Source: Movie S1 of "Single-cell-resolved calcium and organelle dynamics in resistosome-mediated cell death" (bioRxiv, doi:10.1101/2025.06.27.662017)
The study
The authors use a copper-inducible system in Nicotiana benthamiana leaves to switch on a pathogen effector, AVRblb2 from Phytophthora infestans. The sensor receptor Rpi-blb2 responds to it and activates the helper immune receptor NRC4. They then film living cells to follow what happens inside them.

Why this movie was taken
It is part of the basic description of NRC4 behaviour. Leaves of nrc2/3/4 triple-knockout plants transiently express NRC4 3A-GFP (NRC4 with the substitutions L9A/V10A/L14A, fused to GFP; shown in yellow), untagged Rpi-blb2, copper-inducible AVRblb2 and the copper-responsive activator CUP2-p65. Two days after agroinfiltration, copper solution was infiltrated and leaf discs were prepared immediately for confocal imaging, with the focal plane set at the cell periphery. Single panel, one channel. The printed clock, read as h:min:s, runs from 00:00:00 to 01:36:13 over 470 frames (about 12 s apart, calculated); the exact delay between copper and the first frame is not stated. Scale bar 20 µm.

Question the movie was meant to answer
Does the distribution or movement of NRC4 3A-GFP at the cell periphery change after effector expression is induced, and if so how and when?

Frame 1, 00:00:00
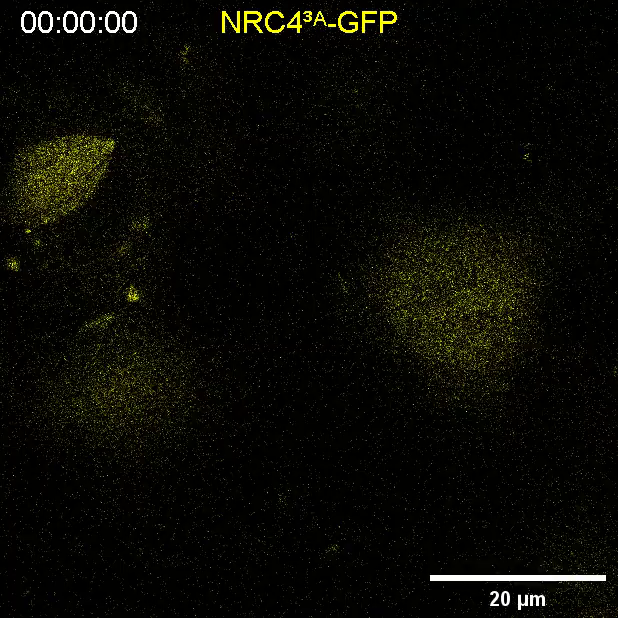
These are leaf epidermal cells of *N. benthamiana*, in which a large vacuole presses the cytoplasm into a thin layer beneath the plasma membrane. Rpi-blb2 is the sensor and NRC4 the helper. In earlier work, NRC4's relative NRC2 was cytoplasmic at rest and, once its sensor was activated, formed oligomers that gathered in puncta at the plasma membrane (PMC9975940); NRC4 is thought to behave similarly, letting calcium in through its N-terminal helices and killing the cell. The 3A substitutions lie in that N-terminal region. In an autoactive NRC4 they reduced cell death without abolishing it (PMC6944444), so the receptor should be easier to follow in a living cell. The knockout plants lack native NRC2, NRC3 and NRC4. Copper acts through CUP2-p65 to switch on AVRblb2, which must be transcribed and translated before Rpi-blb2 can respond.

For now NRC4 looks mostly at rest. NRC4 3A-GFP forms smooth, diffuse patches, probably where the focal plane grazes the cortical cytoplasm of one or more cells, with no field of membrane puncta within them. The sharper, brighter patch may be a thicker pocket of cytoplasm or a cell expressing more protein. A few small bright bodies lie near it; they could be cytoplasmic strands or pre-existing aggregates, and one frame cannot show whether they move.

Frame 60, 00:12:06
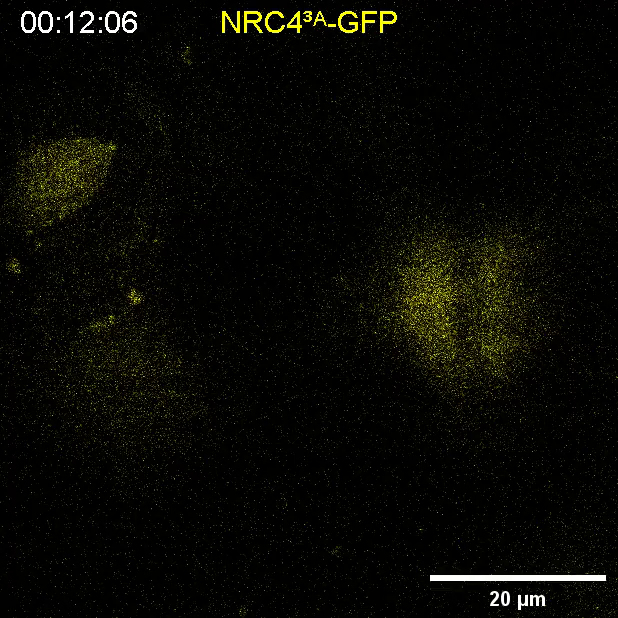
NRC4 still behaves like a soluble protein carried by living cytoplasm, with no sign yet of resistosome puncta. In one cell the cytoplasm reorganises: NRC4 3A-GFP, smooth at first, concentrates by about 4 min into a band across the patch. It spreads out again, forms two bands meeting at an angle by 10 min, and then lies in two broad lobes with a gap 2–3 µm wide between them. Because these shapes come and go within minutes, they are probably cytoplasmic strands remodelled by actin–myosin streaming. The vacuole or an organelle pressing on the cortex could exclude NRC4 from the gap.

The neighbouring patches keep their positions but dim somewhat, more likely through bleaching or slight focal drift than through loss of receptor. The brightest small bodies shift by less than about half a micrometre, so they are not being carried by streaming. As they were there from the start, pre-existing aggregates or anchored pockets of cytoplasm fit better than new activation. AVRblb2 may not yet have accumulated enough.

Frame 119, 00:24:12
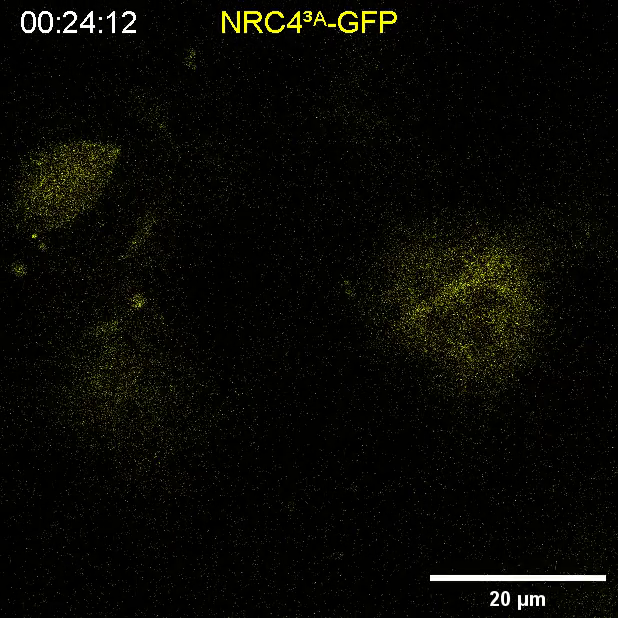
The cytoplasm is still streaming, and NRC4 appears to move with it rather than settle at the membrane. In the actively remodelling cell, the two lobes give way by 14 min to a compact arch of NRC4 3A-GFP about 6 µm across. An oblique strand follows at 16 min and a straight one along one side at 18 min. The signal then evens out, and by 24 min a band curves over a dimmer pocket a few micrometres wide. No arrangement lasts between samples two minutes apart, as expected of actin–myosin-driven strands. The arch and pocket may be cytoplasm wrapping a passing plastid, but no organelle marker can confirm this.

The persistent small bodies shift by under 1 µm together with the neighbouring sharp-edged patch, so this is tissue drift and they stay anchored. No field of new puncta appears, so there is no visible sign of resistosome assembly; AVRblb2 may still be below the level Rpi-blb2 needs. Continued remodelling also argues that this cell remains alive.

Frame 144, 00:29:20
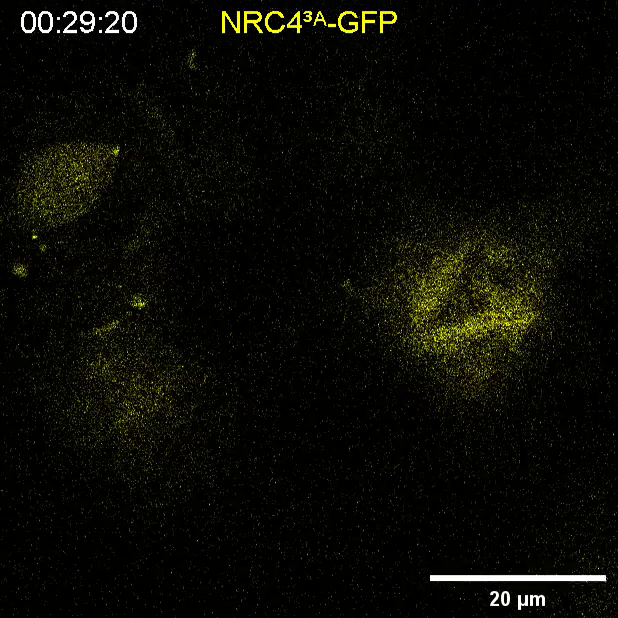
NRC4 is still following the cytoplasm's movements, and the finer timing shows how quickly the strands turn over. In the remodelling cell, the curved band of NRC4 3A-GFP straightens into a strand about 12 µm long by 25:01, then is gone by 25:51, leaving a nearly even haze. Dissolving within 50 s fits actin–myosin remodelling of a soluble pool better than a membrane-anchored assembly. The haze becomes patchy, and by 28:31 a new band forms at a different angle. It strengthens by 29:20 and meets a second band around a dimmer pocket about 5 µm wide, probably vacuole or an organelle excluding the receptor. The brighter bands may reflect thicker cytoplasm in focus rather than more NRC4.

Beside one anchored body, a streak about 4 µm long persists from 25:01, perhaps a steadier strand. A bright point at the tip of the sharp-edged patch is too faint and intermittent to call a punctum, so resistosome assembly is still not evident.

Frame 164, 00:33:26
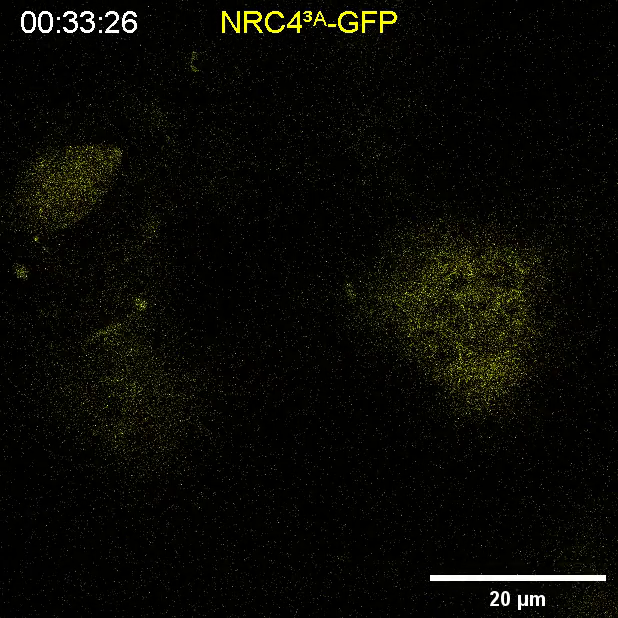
NRC4 still behaves as a mobile cytoplasmic pool, but its coarse strands have now dispersed. In the remodelling cell, the two bands of NRC4 3A-GFP draw into a compact loop by 29:57. They give way to an oblique strand about 12 µm long at 30:46, then a broad ring around a dimmer centre at 31:23. This turnover in under a minute again fits streaming strands, with vacuole or an organelle probably filling the dim centre. By 32:00 only a crescent remains at one edge, and the signal then stays dimmer and finely mottled to 33:26. Cytoplasm may have thinned or moved out of the focal plane; because the haze has formed and reversed before, this is not yet evidence of activation or of streaming stopping.

The mottling has no discrete, lasting spots, so resistosome puncta are still not evident. The streak beside the anchored body now nearly reaches it, about 7 µm long, which supports a cytoplasmic strand there.

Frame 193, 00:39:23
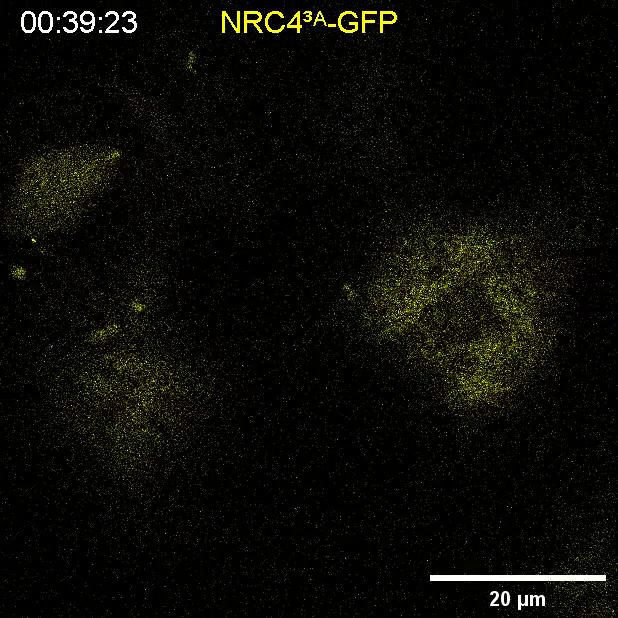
The remodelling cell is still streaming, but NRC4 is also beginning to leave a faint trace that does not move. NRC4 3A-GFP gathers into a band near the lower edge of the patch by 34:28 and a broader one further in by 35:29, then becomes mottled again through 37:20. By 38:21 it forms an oblique strand roughly 12–15 µm long, and a minute later that strand has given way to a ring around a dimmer centre about 7 µm wide. Actin–myosin forces are probably still pushing cytoplasm around the vacuole or a passing organelle, with soluble receptor carried along.

Beneath these shifting strands, a very weak fine grain starts to recur at the same places over one to three minutes, from about 35 min and more clearly by 38–39 min. It is too faint to see as spots in single frames, but soluble protein in streaming cytoplasm should not keep such a pattern, so a small part of NRC4 may already be held at fixed cortical sites. This could be the earliest stage of assembly, still tentative.

The lower neighbouring patch strengthens by 39:23 and the main patch widens, so the plane has probably sunk a little deeper. The streak beside the anchored body shortens to about 4 µm and separates again, supporting a changeable strand.

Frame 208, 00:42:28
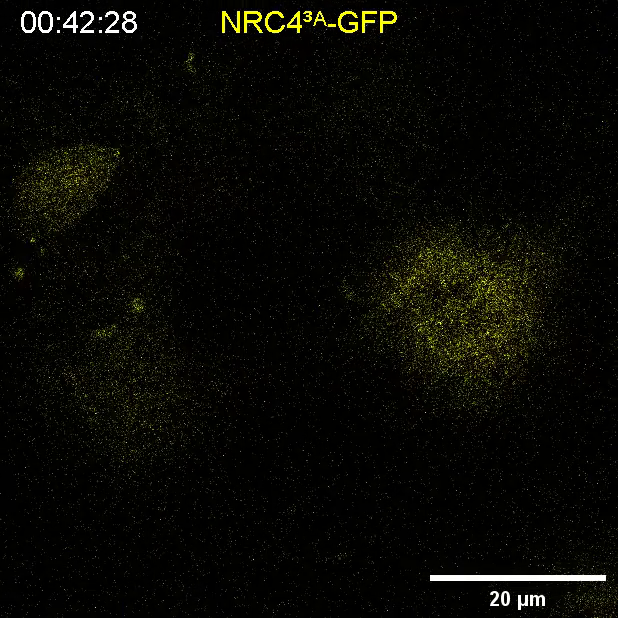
NRC4 now divides between two behaviours in the remodelling cell: part still travels with the cytoplasm, and part is gathering at fixed spots. The ring of NRC4 3A-GFP widens by 39:48 as the receptor shifts toward the rim of the patch. By 40:25 the strongest signal is a band about 12 µm long along the side away from the neighbouring patches. That band weakens and shortens through 41:51, and by 42:28 it has given way to a more compact, mottled haze filling most of the former dim centre. Cytoplasm probably flowed back between vacuole and cortex.

Meanwhile the mottling itself is no longer transient. Its fine points keep their places from one minute to the next while the band fades around them, and they stand out more against the haze than they did before 39 min. A fixed punctate layer lying over moving cytoplasm fits best, and could be early resistosome assembly as AVRblb2 accumulates, although single frames barely resolve the points. The lower neighbouring patch shows a weaker grain of the same kind while it is bright.

The smaller outline at 42:28 need not mean the cell is shrinking: the lower patch, after brightening to 40:25, fades, and the small body beside the remodelling cell dims too, so slight focal drift is likely. The anchored bodies keep their places.

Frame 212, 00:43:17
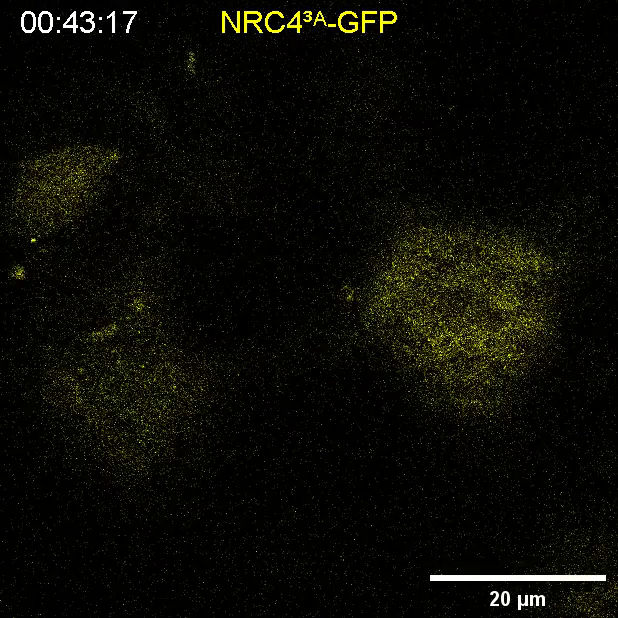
The remodelling cell makes and dissolves another strand within a minute, so soluble NRC4 is still streaming, now beneath a faint layer of receptor that stays put. From the compact haze, NRC4 3A-GFP begins to collect along the lower side by 42:40. By 42:52 it forms a curved band roughly 10–13 µm long beside a dimmer centre. The band broadens and the centre partly refills by 43:05, and by 43:17 the receptor is spread more evenly again. Such rapid gathering and dispersal fits actin–myosin moving a soluble pool around the vacuole or an organelle.

The fine points between and over the band behave differently: while it comes and goes, many remain at the same sites, which favours early clusters anchored near the cortex over grain within the moving cytoplasm. They are still weak next to the haze.

The patch regains its wider outline as the lower neighbouring patch and the small body beside the cell also recover, supporting the earlier reading of slight focal drift rather than shrinkage.

A tiny spot just below the sharp-edged patch sharpens at 42:40 and stays in place through 43:17. It was already faintly present, so an existing body coming into focus is likelier than a new resistosome punctum.

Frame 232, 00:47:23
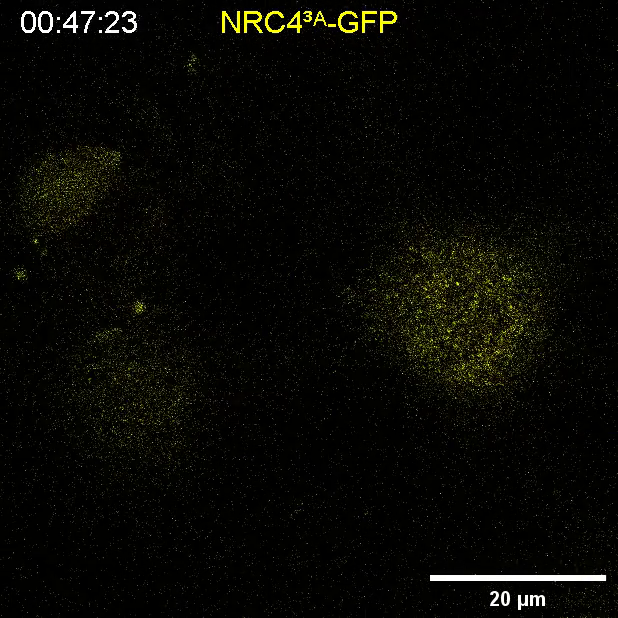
NRC4 clustering is now visible in the remodelling cell while its soluble pool still streams. NRC4 3A-GFP gathers into a short oblique band by 43:54, evens out by 44:43, then lies mainly along one side of a dimmer centre at 45:20 and has shifted again by 45:57, so actin–myosin is probably still driving the cytoplasm.

Against this moving haze, many small points under about half a micrometre stand out and hold their positions. Over about a minute, nearly half of those detectable reappear within a quarter of a micrometre of where they were, several times more than chance alignment would give, though each is close to the noise in any one frame. Points that stay while strands pass them are best explained as early NRC4 assemblies anchored at or near the plasma membrane, probably because AVRblb2 has reached the level Rpi-blb2 needs; small fixed cytoplasmic clumps remain possible without a membrane marker.

The lower neighbouring patch carries a dimmer set of fixed points over the same minutes, so it may be responding at much the same time.

The smaller outline at 47:23 probably reflects focal drift, since the lower neighbouring patch, the streak and the body beside the cell fade too.

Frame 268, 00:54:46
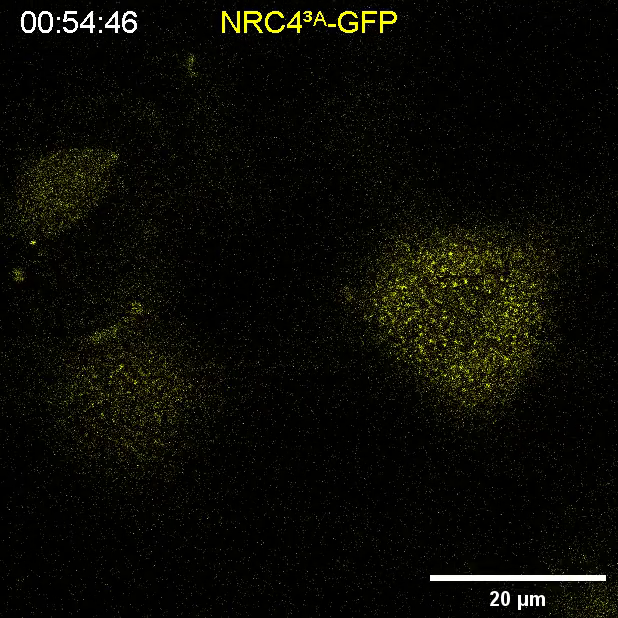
NRC4 in the remodelling cell is steadily shifting from streaming cytoplasm into a dense field of small puncta, with both forms visible together. NRC4 3A-GFP still forms a short band at 48:00. The patch then narrows and dims to 49:02 as the lower neighbour almost vanishes and the sharp-edged patch fades, so the plane drifts briefly off the cortex. When it returns, by 49:39, an oblique strand about 10–12 µm long crosses the patch with discrete points all around it. The strand broadens by 51:05 and fades after about 52:20, and by 53:32 puncta, each about half a micrometre or less, cover most of the patch over remaining haze.

The puncta keep their sites while the strand changes, and they strengthen against the haze throughout. Assembly is therefore gradual and overlaps with streaming rather than replacing it in one step. Probably AVRblb2 has accumulated enough for Rpi-blb2 to activate more and more NRC4, which assembles at the plasma membrane; without a membrane marker this location is inferred. The strand's loss does not yet show that streaming has stopped.

The lower neighbour also carries fixed puncta, dimmer but gaining contrast at a similar pace. The sharp-edged patch gains none, so either its cell is not responding or that plane holds a different structure.

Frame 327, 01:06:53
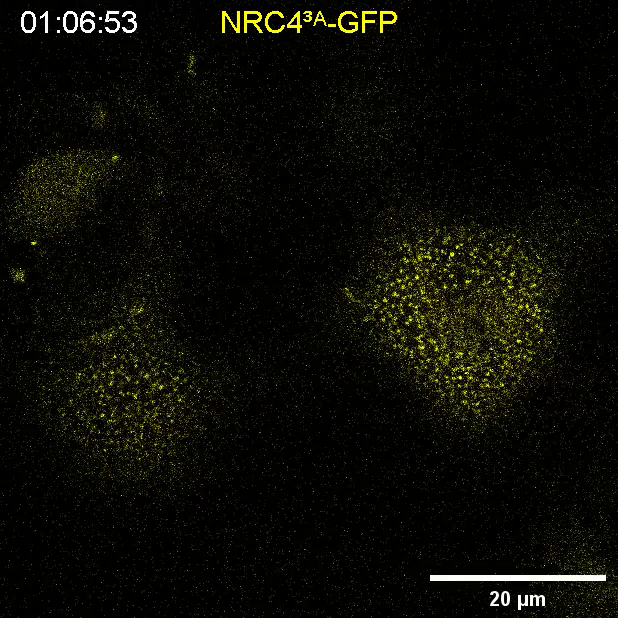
NRC4 activation keeps consolidating, in the remodelling cell and in its lower neighbour together. In the first, the NRC4 3A-GFP puncta brighten continuously from 55 min, reaching roughly half a micrometre wide and just under 1 µm apart, with darker gaps between them. They grow at sites already occupied: most puncta seen at 54:46 are still in place, within about a quarter of a micrometre, six minutes later. This suggests that fixed clusters draw receptor from the diffuse pool, probably as more AVRblb2 accumulates.

At 1:00:43 and 1:06:53 the middle of the patch is hazy while puncta surround it, yet at 1:04:49 puncta cover the middle too. The focal plane probably dips beneath a domed membrane at times, exposing cytoplasm or blurring the puncta above it. That would fit puncta at the membrane. No coarse streaming bands appear, but soluble NRC4 may now be too sparse to reveal them.

The lower patch shows clear puncta by about 55 min and a full field by 1:00, and its puncta gain contrast nearly in step with the first cell's. Its dimness and its sensitivity to focus explain its later appearance, so a real delay is not established; without outlines, the two patches could even belong to one lobed cell. The sharp-edged patch develops no punctate field.

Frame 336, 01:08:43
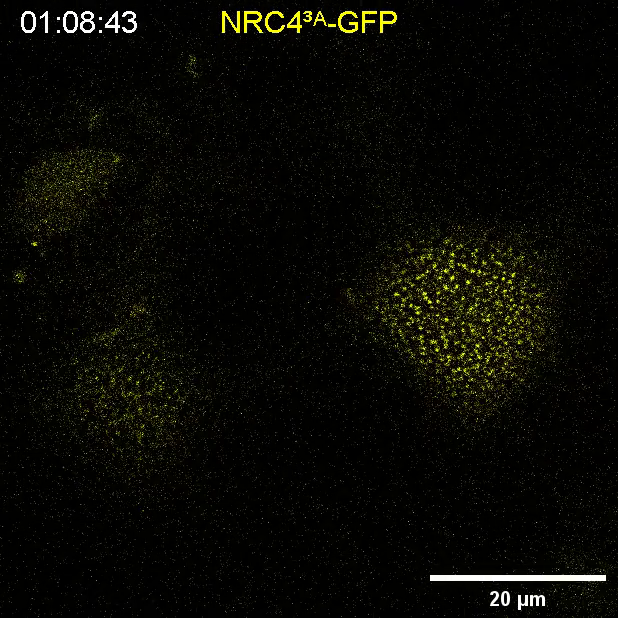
The remodelling cell keeps a dense field of NRC4 puncta, and the puncta are now shown to be essentially immobile. Over the 110 s from 1:06:53 to 1:08:43, about seven in ten NRC4 3A-GFP puncta reappear within a quarter of a micrometre of their earlier positions once slight tissue drift is allowed for, against about one in eight expected by chance. Clusters free to drift in the cytoplasm, or carried by streaming, would have scattered; anchoring at or close to the plasma membrane fits better.

The hazy middle, still visible at 1:07:17, fills with discrete spots by 1:08:43 while the patch outline narrows and the lower patch fades. All three fit a focal plane shifting outward through a domed cortex, leaving the cytoplasm for the punctate layer above. Fresh assembly in the middle is less likely, since puncta already covered it at 1:04:49; the lower patch's dimming therefore need not mean its puncta are dissolving.

No coarse band forms at this closer sampling, although such strands earlier came and went within a minute. More of the receptor may now be locked in puncta, streaming may have slowed, or the plane may miss the moving cytoplasm. The sharp-edged patch stays largely smooth, with no comparable response.

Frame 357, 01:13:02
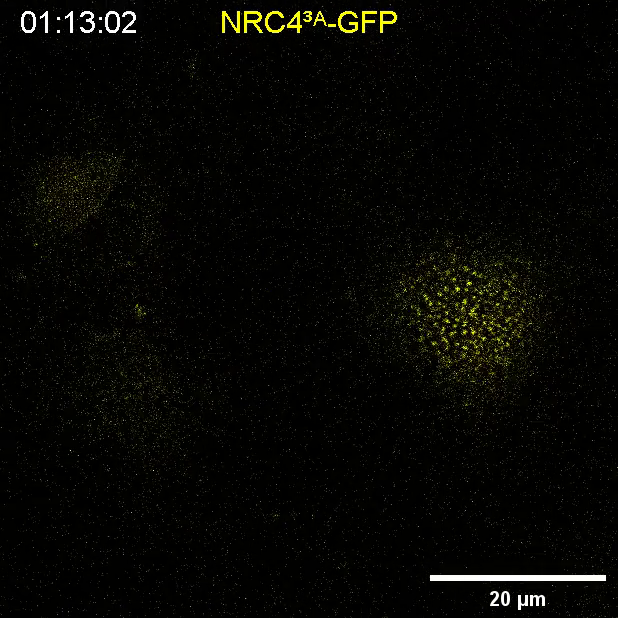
The NRC4 puncta persist in the remodelling cell, and the way they leave view strengthens the case that they lie at or near the plasma membrane. The field is broad and dense through 1:10:10, then narrows from the edges to about 15 µm and dims by 1:13:02, yet the remaining centre still shows discrete NRC4 3A-GFP spots with dark gaps. Spots rather than cytoplasmic haze in the last visible part fit a plane leaving the top of a domed cortex. The lower patch fades from puncta to faint haze, and the smooth patch and anchored bodies dim too, so shared focal drift explains this better than puncta dissolving or cells dying; bleaching may add a little.

The puncta still visible are the same ones: even as the field shrinks, about six in ten of those at 1:08:43 can be matched at 1:13:02 to within a quarter of a micrometre, far above chance, and many of the rest lie in the lost rim. They neither wander nor merge, as expected of anchored clusters.

No strand crosses the field even while it is wide, at under a minute between views. Receptor may have left the soluble pool for puncta, or streaming may have slowed; neither is proved.

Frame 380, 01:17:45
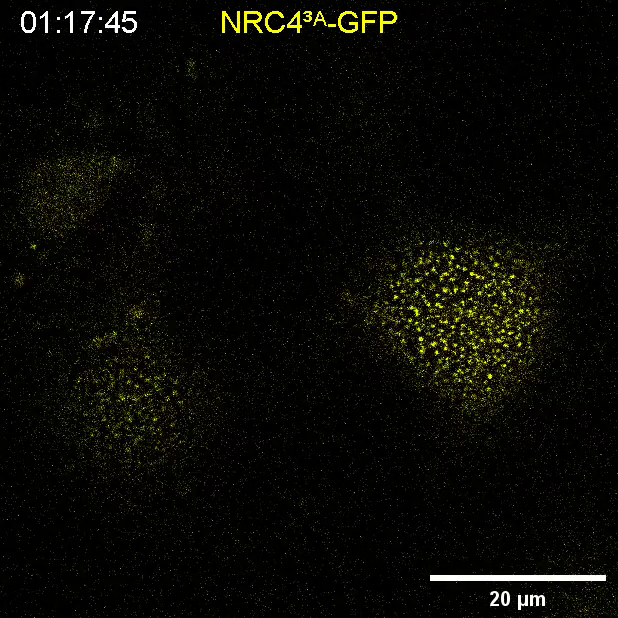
The NRC4 assemblies are stable over these minutes: the puncta in the remodelling cell were lost from view, not dissolved. The NRC4 3A-GFP field is dimmest and narrowest near 1:14:40, then recovers steadily, reaching about 20 µm across by 1:17:45. Most puncta return at the same sites, about eight in ten of those visible at 1:13:02 lying within a quarter of a micrometre once tissue drift is allowed for. The lower patch regains its own clear puncta, and the smooth patch, the small bodies and the streak beside the anchored body return too. This is focal drift reversing, not new clusters forming.

The existing puncta have, however, kept growing. With the patch at nearly the same outline, they are about 15% brighter than at 1:08:43, although the smooth patch has not brightened. Recruitment into fixed clusters therefore probably continues. At 1:17:45 bright spots with dark gaps fill the patch, without the hazy middle seen at 1:06:53; continued recruitment may have thinned the soluble pool, but a plane lying closer to the membrane would look similar.

No streaming strand crosses the field. The patch keeps its shape with no sign of collapse, consistent with the 3A substitutions weakening killing, though viability is not measured. The sharp-edged patch gains no puncta.

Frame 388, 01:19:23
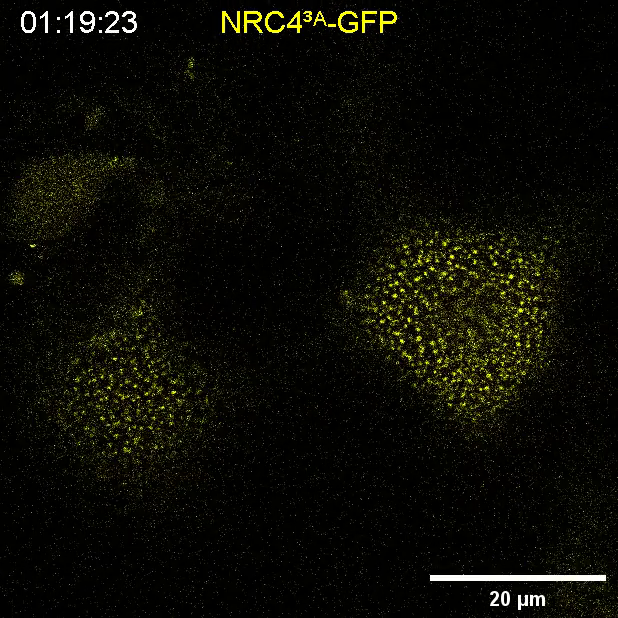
The NRC4 puncta stay in place while the focal plane passes beneath part of their layer, where some NRC4 may still be unassembled. The NRC4 3A-GFP puncta cover the whole patch at first. From about 1:18:34 those in the middle give way to fine-grained haze, which spreads from the centre until by 1:19:23 it is roughly 8 µm across and ringed by puncta that stay crisp, with dark gaps between them. Meanwhile the patch widens slightly, and the lower patch shows a broader, clearer field. A focal plane sinking through a domed cortex explains all three: it cuts the membrane layer at the rim and the space beneath it in the middle. Central puncta dissolving is less likely.

The haze could be soluble NRC4 in that cytoplasm, which would mean activation has not emptied the pool, or blurred light from the puncta just above; one plane cannot separate them. It shows no strands that move from frame to frame beyond the noise, so either little soluble receptor remains to mark streaming or the streaming is weaker than before. The sharp-edged patch, larger now, shows no puncta even toward its edges, favouring little or no activation there.

